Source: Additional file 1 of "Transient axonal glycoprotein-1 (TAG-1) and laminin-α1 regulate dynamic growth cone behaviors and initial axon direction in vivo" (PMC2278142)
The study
The authors film the first axons to grow in the midbrain of living zebrafish embryos, those of the nucleus of the medial longitudinal fascicle (nucMLF), and test what the cell adhesion molecule TAG-1 and the matrix protein laminin-α1 do in their growth.

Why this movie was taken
It is part of the basic description of normal growth. The embryo is an uninjected Tg(pitx2c:gfp) transgenic, with no knockdown or mutation; GFP labels the nucMLF neurons, cell bodies and axons (white on black here). The yolk was paralysed and removed, and the embryo was filmed from its ventral side by epifluorescence with a 60× objective at 29°C. Single panel: anterior is left, so caudal is right; the ventral midline is up. The rightmost part of the cluster is therefore its caudal end. The excerpt begins at 17 hours post fertilization, with one image per minute; the file seems to repeat each image about three times. No clock or scale bar is visible in the frames supplied.

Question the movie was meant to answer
How do normal nucMLF axons and their growth cones behave as they grow, relative to one another and to the surrounding tissue?

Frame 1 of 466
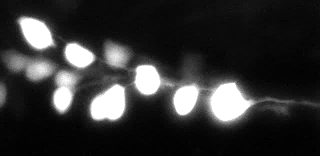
The nucMLF is a small cluster of early-born neurons in the ventral midbrain, and its axons are the first to grow there, pioneering the medial longitudinal fascicle. From other work, these axons descend through the hindbrain into the spinal cord, where they later help drive swimming. Each axon is led by a growth cone, whose actin-rich filopodia and lamellipodia sample both neighbouring axons and the surrounding neuroepithelium and its basal matrix. TAG-1, an adhesion molecule on the axon surface, could mediate contact between axons, while laminin-α1 in the basement membrane could supply substrate or polarity cues. This unperturbed embryo shows the normal behaviour against which their loss can be judged.

At 17 hpf outgrowth is under way but staggered. At the caudal end, a large GFP-filled profile, perhaps more than one soma, tapers into a thin axon that already runs caudally out of view. Beside it a shorter, fainter process ends in a broadened tip, probably a follower's growth cone. Farther rostral, fine neurites run from soma to soma along the cluster, suggesting that anterior neurons send axons caudally past their neighbours. Several rostral somata are dim, either because they are deeper and out of focus or because they express less GFP.

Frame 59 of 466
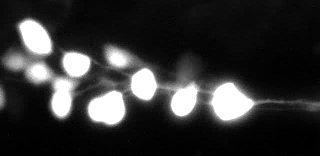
The second axon is now growing caudally alongside the pioneer. Its broadened tip changes shape as it goes, and its leading edge covers roughly seven-tenths of the large caudal profile's width in the first 13 minutes, reaching the edge of the field; its broad part still lies there at 19 minutes. A thin, straight shaft trails behind it. This confirms the earlier guess that it is a growth cone. Actin-driven protrusion, with adhesion that lets the cone pull forward, probably powers the advance.

The follower keeps close to the pioneer and nearly converges with it caudally. That fits axon–axon adhesion, perhaps through TAG-1, but both could simply be following the same matrix. The pioneer, wavy at first, has straightened, probably under tension from its unseen growth cone.

Rostrally, a dim soma near the midline brightens and tapers caudally, suggesting an emerging axon, though a focus change could also reveal one already there. Fine neurites between the somata change shape without clear net advance.

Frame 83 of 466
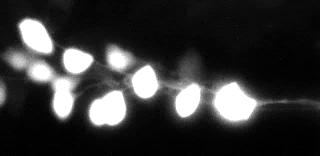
The follower's growth cone has now left the field, and both axons run caudally as a closely paired tract. Its broadened trailing part lingered at the edge for several minutes before only thin shaft remained, so its advance may have slowed, though its leading edge is out of sight. The two shafts stay very close without collapsing back, showing stable companionship but not whether axon–axon adhesion or a shared substrate maintains it. A small bright swelling on the pioneer shaft is probably a varicosity or cargo.

Several somata reshape over these eight minutes. A rostral neuron draws its caudal side into a point, in line with a fine process, which fits axon outgrowth or tension along an existing neurite. The large caudal profile instead becomes blunter around its axon base. The dim soma near the midline has lost much of its caudal taper, weakening my earlier suggestion of an emerging axon. Faint neurites between the somata keep changing without a clear net advance.

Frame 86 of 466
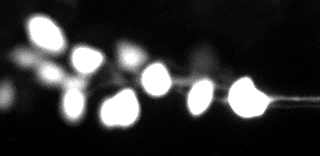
The nucMLF neurons keep nearly the same arrangement while the whole cluster moves caudally together within about a minute. Such a quick, shared displacement fits embryo movement or reframing better than neuronal migration, and the slight extra spacing toward the caudal end is too small to establish tissue stretch.

The pioneer and follower axons now lie as two nearly parallel shafts with a narrow gap between them, where they had looked almost merged. At least along this stretch they are companions rather than tightly zippered together, so intermittent adhesion or a shared substrate remains possible; a new focal plane may simply have revealed the gap. The large caudal profile shows a sharper taper into the axon base, perhaps from tension along the shaft or from the altered view.

The fine neurites between rostral somata fade as those somata blur, so their loss is probably defocus and cannot be read as retraction.

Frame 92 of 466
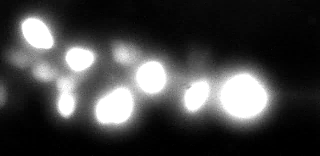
The nucMLF neurons probably have not changed much in these two minutes; the tissue has shifted in depth relative to the focal plane. Both axons fade along their visible length, the fainter follower first, without a retreating tip or a trail of beads. Retraction or degeneration would hardly erase two shafts so evenly while leaving the cell bodies intact. The large caudal profile loses its tapered axon base and looks round within a broad halo, so this is probably defocus rather than a neuron rounding up.

The most rostral bright soma becomes crisper as the caudal profile blurs, suggesting that the cluster spans several depths or has tilted. The neurons also drift rostrally, more at the rostral end, partly reversing the earlier caudal shift and again fitting embryo movement or refocusing.

The earlier blunting of the caudal profile may therefore also have been partly a focus effect. Axon spacing cannot be judged here.

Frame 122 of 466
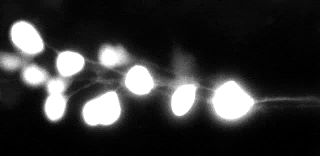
The nucMLF axons were intact all along: within two minutes both the caudal shaft and the tapered axon base of the large caudal neuron return, far too fast for regrowth. This confirms that their disappearance was defocus. A milder fade and recovery follows, so changes in brightness here say little about growth.

As focus improves, the neurons' connections become clearer. Fine neurites from several rostral somata converge in a small mesh just rostral to the next bright soma, and others continue past the more caudal cells. This strengthens the idea that rostral neurons send axons caudally past their neighbours, probably using earlier neurites or a shared matrix as a path. The mesh could include a growth cone or simply crossing neurites, as no tip clearly advances.

Beyond the cluster, a fainter shaft again lies close beside the brighter one, so the paired arrangement persists. The somata drift slowly rostrally together while keeping their order, which fits whole-tissue movement rather than individual neuronal migration.

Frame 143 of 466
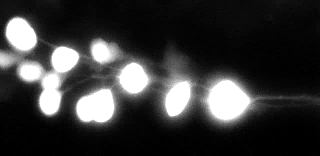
The nucMLF neurons mostly hold their places over these seven minutes while the fine neurites between them rearrange. The neurite from the most lateral rostral soma keeps its caudal course toward the next bright cell, but the web linking it to a more medial neurite persists for most of the interval and then thins, leaving smoother, straighter strands. Filopodia or a small growth cone letting go would fit, as would tension straightening the neurites or a slight focus change; I see no tip clearly moving on.

Beyond the cluster, the paired axons separate visibly just past the large caudal profile and approach each other again farther caudally. This supports the idea of companions that touch intermittently rather than a tightly zippered bundle, though focus may help reveal the gap.

A faint haze now appears lateral to the axon base, against the edge of the caudal profile. It could be a new process coming past that soma, but it is still too blurred to separate from the soma's own glow. The slow shared rostral drift continues, again without neurons changing order.

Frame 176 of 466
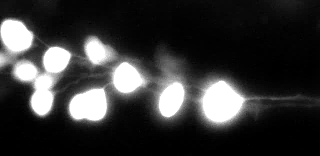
A third growth cone is probably emerging beside the large caudal profile. A faint haze lateral to the axon base, present at the start of these 11 minutes, resolves into a small fan with short lateral points, like a lamellipodium bearing filopodia. It most likely leads an axon from a more rostral neuron that has passed behind the bright soma, supporting the idea that rostral neurons send axons caudally past their neighbours. A side protrusion from the existing follower, or better focus on a cone already there, could look similar. The fan barely advances but its outline changes, so it may be exploring where it meets the earlier axons.

Two somata rostral to the caudal profile, a rounded neuron draws out a caudal point with a small bright tip, probably an axon base forming or pulled by tension. Neurites among the rostral cells shift without clear net advance, and the pioneer and follower stay paired while the shared rostral drift continues.

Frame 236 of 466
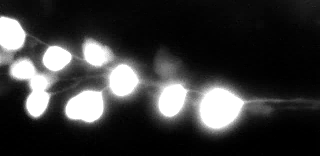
The third growth cone is now creeping caudally along the lateral side of the paired axons. Its fan lengthens into a broad tongue, gaining roughly a quarter to a third of the large caudal profile's width, nearly all of it in the first 12 minutes. It then nearly stalls while its outline keeps changing and short lateral points reappear. This strengthens the growth-cone reading. It is clearly slower than the follower was, perhaps because it is exploring neighbouring axons or matrix, with protrusion and retraction nearly balanced. Its parent neuron remains hidden.

The large caudal soma begins to shift laterally relative to the bright axon, which now leaves from its medial side rather than nearly its middle.

The soma just rostral to it gradually draws out a caudal, midline-facing point in line with a fine neurite, consistent with an axon base forming or being pulled. The next soma rostrally instead loses its caudal point, weakening my suggestion that a new axon was forming there; such points may be transient. A faint veil appears just lateral to the most rostral neurite, possibly another growth cone using it as a path, though focus could reveal it too.

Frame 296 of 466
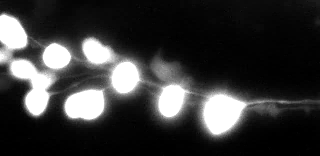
The third growth cone is still exploring more than advancing. Over about 20 minutes its leading edge gains only about a sixth of the large caudal profile's width relative to the axon base, while short lateral points come and go. Its broadest part has shifted caudally and the region behind it is thinner, perhaps the start of a shaft. It stays beside the earlier axons, which fits guidance by axon contact or shared matrix.

A second, dimmer neuron near the midline, beside the two most caudal bright somata, becomes polarized in the later half: its midline-facing point sharpens, and a faint veil spreads caudolaterally toward the neurite linking those somata. It is not the dim soma that tapered early on, which lies farther rostrally. Such a shape could precede an axon, although sharper focus may contribute and no distinct axon is visible.

The large caudal soma changes from rounded to pear-shaped, its lateral side drawn to a blunt point, and its centre keeps sliding laterally from the bright axon, which stays in place at its medial side. Soma displacement with cortical remodelling, crowding or tension is likelier than axon retraction; a slight roll of the embryo could add to it.

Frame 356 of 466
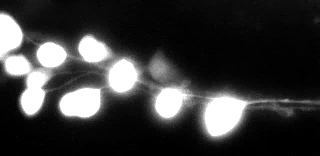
The third growth cone has switched from mostly exploring to steadier caudal advance. Over about 20 minutes its leading edge gains roughly three-tenths of the large caudal profile's width beyond the axon base, about twice its previous gain, and the tissue behind it narrows into a thin shaft. Its lateral points keep changing as it moves, so protrusion now probably outpaces retraction and the trailing membrane consolidates into axon. It stays beside the earlier axons, which fits use of them, or their matrix, as a path.

The dimmer midline neuron withdraws its broad caudolateral veil over the later half, leaving a teardrop soma. Meanwhile a small ruffled tuft becomes distinct where the veil had pointed, on the medial side of the neurite linking the two most caudal bright somata. This could be the neuron's emerging growth cone reaching the tract, or another neuron's cone passing; no continuous shaft joins them.

Far rostrally, the faint veil shrinks on the lateral side of the neurite while a similar one appears on its medial side, as if a growth cone had crossed over. The rostral somata drift rostrally while the caudal profile stays put, so the cluster lengthens slightly, probably by tissue movement.

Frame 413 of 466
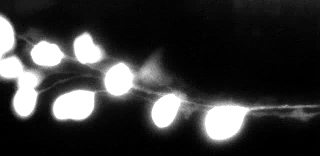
At least two growth cones are now using the tract. The third makes its fastest advance so far, gaining about two-fifths of the large caudal profile's width beyond the axon base in about 19 minutes and trailing a thin shaft. Its body lies along the follower axon and, in the later half, sends a short protrusion across the gap that appears to touch the pioneer as well. Contact adhesion, perhaps through TAG-1, is plausible, but a shared matrix would also fit.

A second fan with fine points becomes distinct in the later half, just caudal to the next soma rostrally and lateral to the main neurite; it is probably another rostral neuron's growth cone passing behind that soma, much as the third appeared.

The dimmer midline neuron spreads into a triangle with a sharp midline-facing point. From its caudal corner a faint band now runs along the medial side of the tract to the caudal soma, the best sign yet that this neuron is sending out an axon. A third, very faint fan emerges beyond that soma, medial to the pioneer, and could be its growth cone, though the soma hides any join. The rostral somata keep drifting rostrally, lengthening the cluster.

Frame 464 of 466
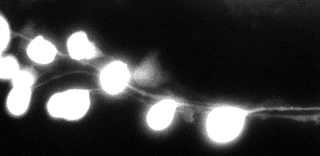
The third growth cone keeps travelling caudally beside the earlier axons, and its broad part reaches the edge of the field within about 17 minutes. Its body gains roughly two-fifths of the large caudal profile's width, similar to the recent pace, and stretches into a slimmer wedge. That fits less lateral exploration and more forward protrusion, though its front is now out of sight. Its bridge to the pioneer is gone, and a dark gap separates its trailing shaft from that axon along much of the visible stretch, so it follows the tract without being tightly bundled to it.

The second fan changes outline but holds its position relative to the caudal profile; the soma beside it drifts rostrally, so the wider space between them is not evidence of advance. It is probably still exploring, as the third cone did before speeding up.

Medial to the pioneer, the very faint fan persists and creeps caudally by perhaps a fifth of a soma width. The band from the dimmer midline neuron also persists in line with it, which strengthens the idea of an axon from that neuron, though the caudal soma still hides the join. Rostrally, two neighbouring strands become one smoother arc, suggesting neurites coming together, although focus may contribute.

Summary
The nucMLF builds its tract one axon at a time: a pioneer leads caudally and later growth cones travel beside it. At 17 hpf the pioneer already extends out of view. A follower's leading edge covers about seven-tenths of the large caudal soma's width in 13 minutes, reaching the field edge; its broad part leaves by about 28 minutes. The two shafts then stay paired, with gaps opening between them (frames 86 and 143).

From about 45 minutes a third growth cone emerges beside the caudal soma, becoming distinct by about 1 hour. It lengthens briefly, mostly explores until about 1 h 40, then speeds up, trailing a thin shaft and briefly bridging to the pioneer (about frames 389–416). Its broad part reaches the field edge by about 2 h 35. A further fan appears behind the next soma by about 2 h 15 and holds its position, while a very faint one creeps along the pioneer's medial side from about 2 h 10. Actin protrusion and adhesion probably power these movements.

Brief axon disappearances were defocus, and the shared rostral drift was probably tissue movement. Times assume one image per minute, each repeated three times.

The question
Partly answered. Normal growth cones emerge in sequence, keep a caudal course and follow earlier axons, but not as a tightly fused bundle (frames 86, 143, 464). The third alternates between exploring, with changing lateral points and little net gain (frames 212–296), and steadier advance (frames 296–464). No established axon clearly retracts or turns back here. The tract is not the only place normal cones go, however: the study's second movie of an uninjected embryo is described as showing one leave the cluster, collapse, retract and then join a neighbouring axon.

Relations to surrounding tissue remain unanswered, because the neuroepithelium and basal matrix are unlabelled. Proximity, and even apparent touch, cannot separate TAG-1-mediated axon contact from a shared laminin path. The pioneer's own growth cone is never seen. Out-of-focus neurites and the lack of a scale limit speed measurements.

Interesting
First, the third growth cone lingers just past a bright soma before accelerating, and the fan behind the next soma also waits. Somata may be local choice points, or sticky. Confidence is low to moderate: there are two cases and the parent cells are hidden. Mosaic membrane labelling and confocal tracking could map pauses, and removing a soma by laser would test its role.

Second, the caudal soma slides laterally from the pioneer by about a third of its own width, mostly after the first hour (frames 143, 296, 464), and its centre-to-centre distance from its rostral neighbour grows by about half. Axon tension, soma displacement, tissue growth or a slight roll of the embryo could explain this. I am fairly sure of the geometry, not the cause. By the end the bright axon skirts the soma's medial edge, so the pioneer may not belong to this neuron. Labelling single neurons would settle that; cutting the axon while tracking neighbouring nuclei would test tension.

Third, the dimmer neuron near the midline changes between pointed, veiled and triangular shapes (frames 143, 296, 464), then shows a faint caudal band in line with the faint medial fan (from about frame 389). It may be testing polarity before forming an axon. Confidence is low because focus varies and a soma hides any join. Three-dimensional imaging with F-actin and centrosome reporters could test this.

